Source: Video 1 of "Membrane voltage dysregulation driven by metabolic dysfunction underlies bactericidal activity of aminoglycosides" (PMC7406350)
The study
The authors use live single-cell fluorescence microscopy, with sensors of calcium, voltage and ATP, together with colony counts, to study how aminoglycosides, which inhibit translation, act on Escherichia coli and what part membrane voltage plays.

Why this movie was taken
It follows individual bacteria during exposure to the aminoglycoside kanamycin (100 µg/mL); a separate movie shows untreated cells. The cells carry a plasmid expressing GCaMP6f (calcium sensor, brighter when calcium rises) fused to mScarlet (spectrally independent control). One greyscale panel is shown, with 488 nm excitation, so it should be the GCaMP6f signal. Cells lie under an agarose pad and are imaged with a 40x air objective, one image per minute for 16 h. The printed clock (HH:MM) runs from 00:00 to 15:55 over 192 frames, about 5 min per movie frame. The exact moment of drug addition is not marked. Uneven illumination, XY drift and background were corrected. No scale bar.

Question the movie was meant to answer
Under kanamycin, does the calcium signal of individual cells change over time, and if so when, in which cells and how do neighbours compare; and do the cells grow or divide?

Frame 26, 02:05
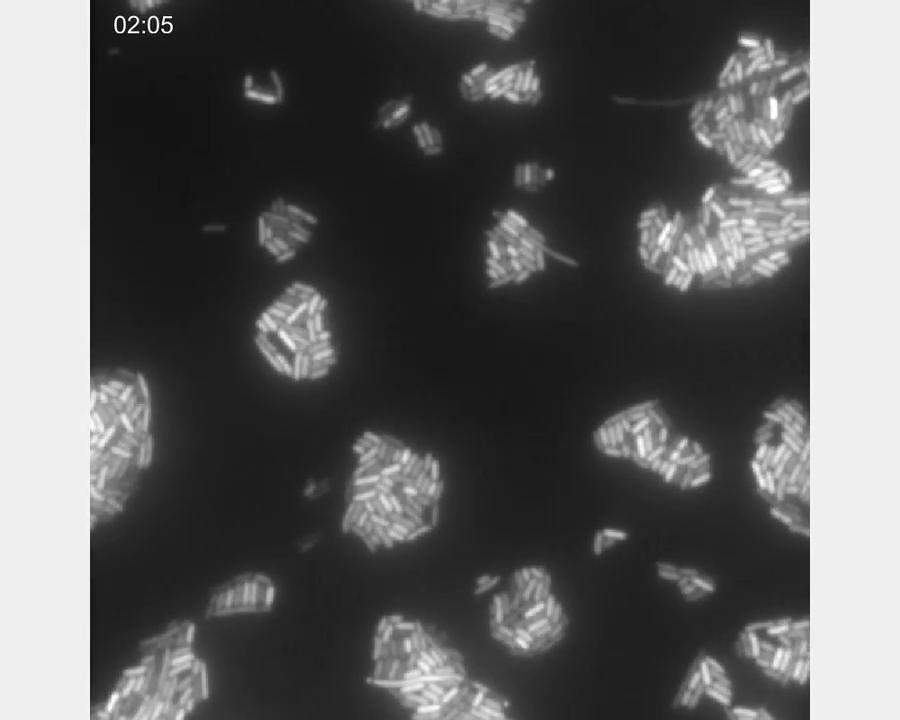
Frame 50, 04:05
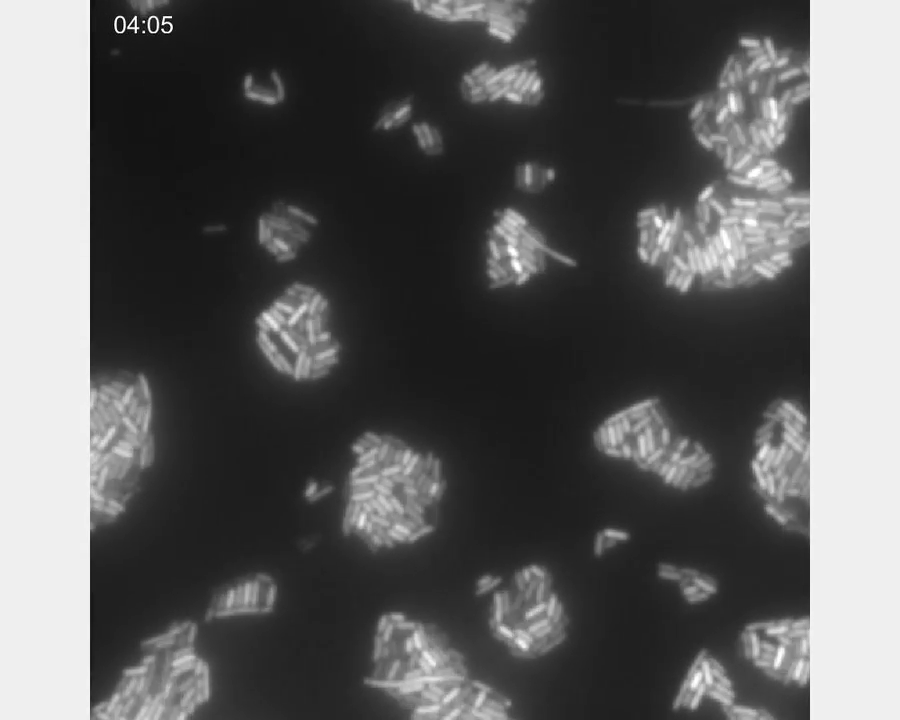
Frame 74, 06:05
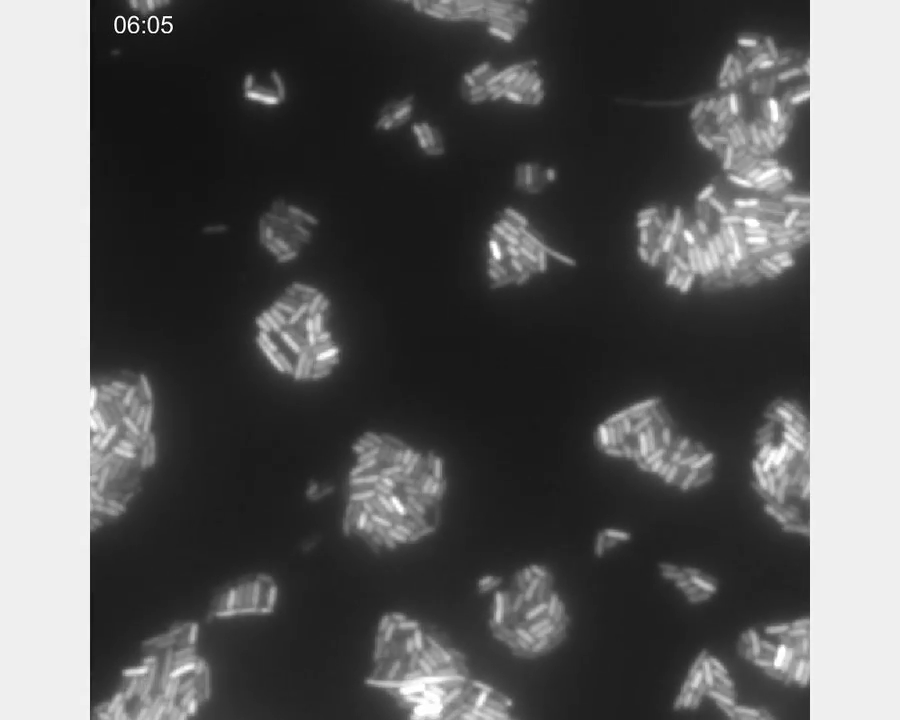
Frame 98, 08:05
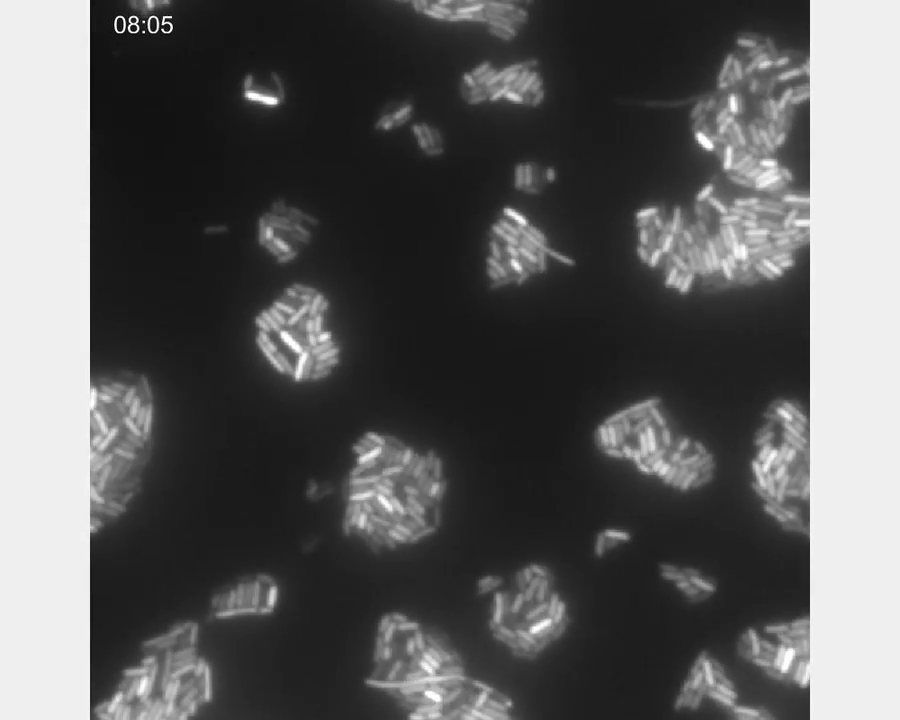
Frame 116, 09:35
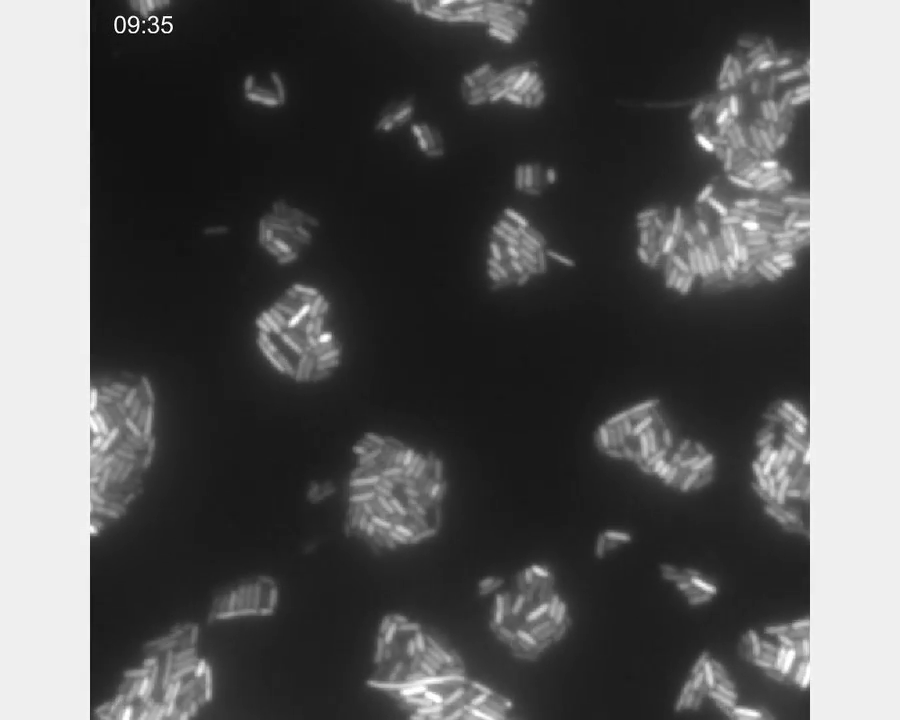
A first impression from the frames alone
Calcium activity returns to the same local patches for many hours. Seen: neighbouring inner rods of the crescent colony are bright at 01:45 and 02:15, and again at 09:05, 10:25, 11:20, 11:35, 12:15, 12:40 and 13:10, though not always the same rods. The joining lobe brightens as a group around 02:05, 03:10, 06:05 to 06:20, 07:15 and 15:55. Other parts of the same colonies stay quieter in these views. Inference: besides independent firing, neighbourhoods may share a lasting excitability. This could come from a common lineage (damage, plasmid or channel content), a local pool of potassium or another released ion, or local oxygen and nutrient differences. No travelling front is seen, so the patch would be a shared bias and not a wave.

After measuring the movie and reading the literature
Active calcium patches are chance plus light spread
In one field of kanamycin-treated bacteria, each rod tends to keep its own firing habit for hours, but after allowing for light spilling from bright neighbours no sign was found that neighbours fire together or share a lasting excitability beyond chance.

Kanamycin-treated E. coli in this movie flash on and off for hours. The first reader noticed bright rods returning in two places, the inner crescent and a small joining lobe, and asked whether neighbourhoods share a lasting excitability. Lineages, a red reference channel and perfusion are not available, so no cause could be tested; what can be tested is whether neighbours are more alike than chance.

The bright rods are there. But around an isolated firing rod nearly a third of the change appears just outside its edge, so packed neighbours seem to brighten together. I aligned the movie, outlined 329 rods and solved each frame for every rod's own light. Touching rods correlate at 0.35 in raw light and 0.001 after unmixing, no more than when rods swap places. Pairs still firing identically were almost all two pieces of one rod.

The lobe is ordinary: its 7 rods fire as often as the rest of the colony, independently, with at most one of seven above threshold at the cited frames. It is brighter and densely packed throughout. The 13 inner-crescent rods do fire more, 11.4 against 6.9 events, and form the busiest 14-rod neighbourhood in the field; but shuffled colonies give one as busy 12% of the time.

Active rods do not cluster in 7 of 7 versions of the measurement, some free of any spread model. A rod's own first eight hours predict its second eight (rho 0.40); its neighbours' do not. What lasts is a property of the single rod.

Controls: a synthetic movie of independent rods gives 0.0015 at contact, and planted 10% co-firing is recovered as 0.051. The fitted halo matches 8 rods in small groups.

Results against this reading: glow in large colonies is wider than a lone rod predicts; independent rods explain most of it, but an excess remains within about 6 px of the edge. A weaker halo leaves r near 0.09, raw coincidences at contact are raised, and the slow envelope at contact is slightly raised. Imperfect outlines may explain these; weak coupling of touching rods, or weak patchiness, is not excluded.

The source paper already says, citing this movie, that fluctuations are uncoordinated between neighbours; none of the nine figures and supplements opened plots it against distance. This one field supports that sentence. Light-stressed E. coli clusters do synchronise elsewhere, so independence is not trivial, but here it is already stated.

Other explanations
1. Shared lasting excitability of a neighbourhood (lineage, ions, oxygen): about 7%. For: inner crescent with 1.6 times its colony's events; a 6-rod scan elsewhere (714,687) gave p=0.039, one of three sizes, with 10 and 14 rods at p=0.22 and 0.12. Against: no general clustering in 7 of 7 versions and no shared slow modulation at 16-50 px over 35-185 min (z -0.8 to 0.7). At contact the slow envelope is somewhat raised (z 1.5-2.8), and planted modulation at gain 0.6 was found (z=7.2) but at 0.3 only marginally (z=1.9), so a weak effect is not excluded.
2. Coupling of touching or sister cells: about 7%. For: the leftover near-edge excess; a 25-min lag at contact, r=0.013, z=3.0, one of 49 cells tested; 29 close pairs at r>0.9. Against: nearly all those pairs are end-to-end pieces of one rod or undivided rods; 55 side-by-side contact pairs have mean r 0.014; unmixed contact r is 0.001. Imperfect outlines and unsegmented cell edges would also give a near-edge excess (inference).
3. Focus, drift or display change: about 1%. Brightening is in single rods at different times after registration.
Sensor content per rod could not be tested without the red channel; event count is unrelated to baseline brightness (r=0.04) and falls with segment area (r=-0.34).

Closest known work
Nearest: PMC7406350 (source, opened), same movie, already states that neighbours are uncoordinated; what is left as new is only the distance measurement behind that sentence. PMC8148219 (opened by keyword): single-cell calcium dynamics in E. coli under kanamycin with mixed onset times; no spatial analysis in the passages returned. PMC11928028 (opened by keyword): light-stressed E. coli read with ThT, where clustered cells are more synchronous than sparse ones and 3D biofilms carry wavefronts; different stress, dye and time scale, and the opposite outcome.

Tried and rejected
An early correlation at 10-16 px (r=0.146) and activity clustering there (p=0.012) came from rods split by the segmentation; both vanished after merging. Slow-envelope signals at 50-150 px and lagged signals at 15-25 min under circular shifts mostly disappeared when rod positions were swapped within colonies, which keeps the common time course. Core-minus-ring contrast gives -0.30 at contact because the ring catches the neighbour's light, so its contact value was not used. Merging at r>0.5 could hide a few truly synchronous sister pairs.

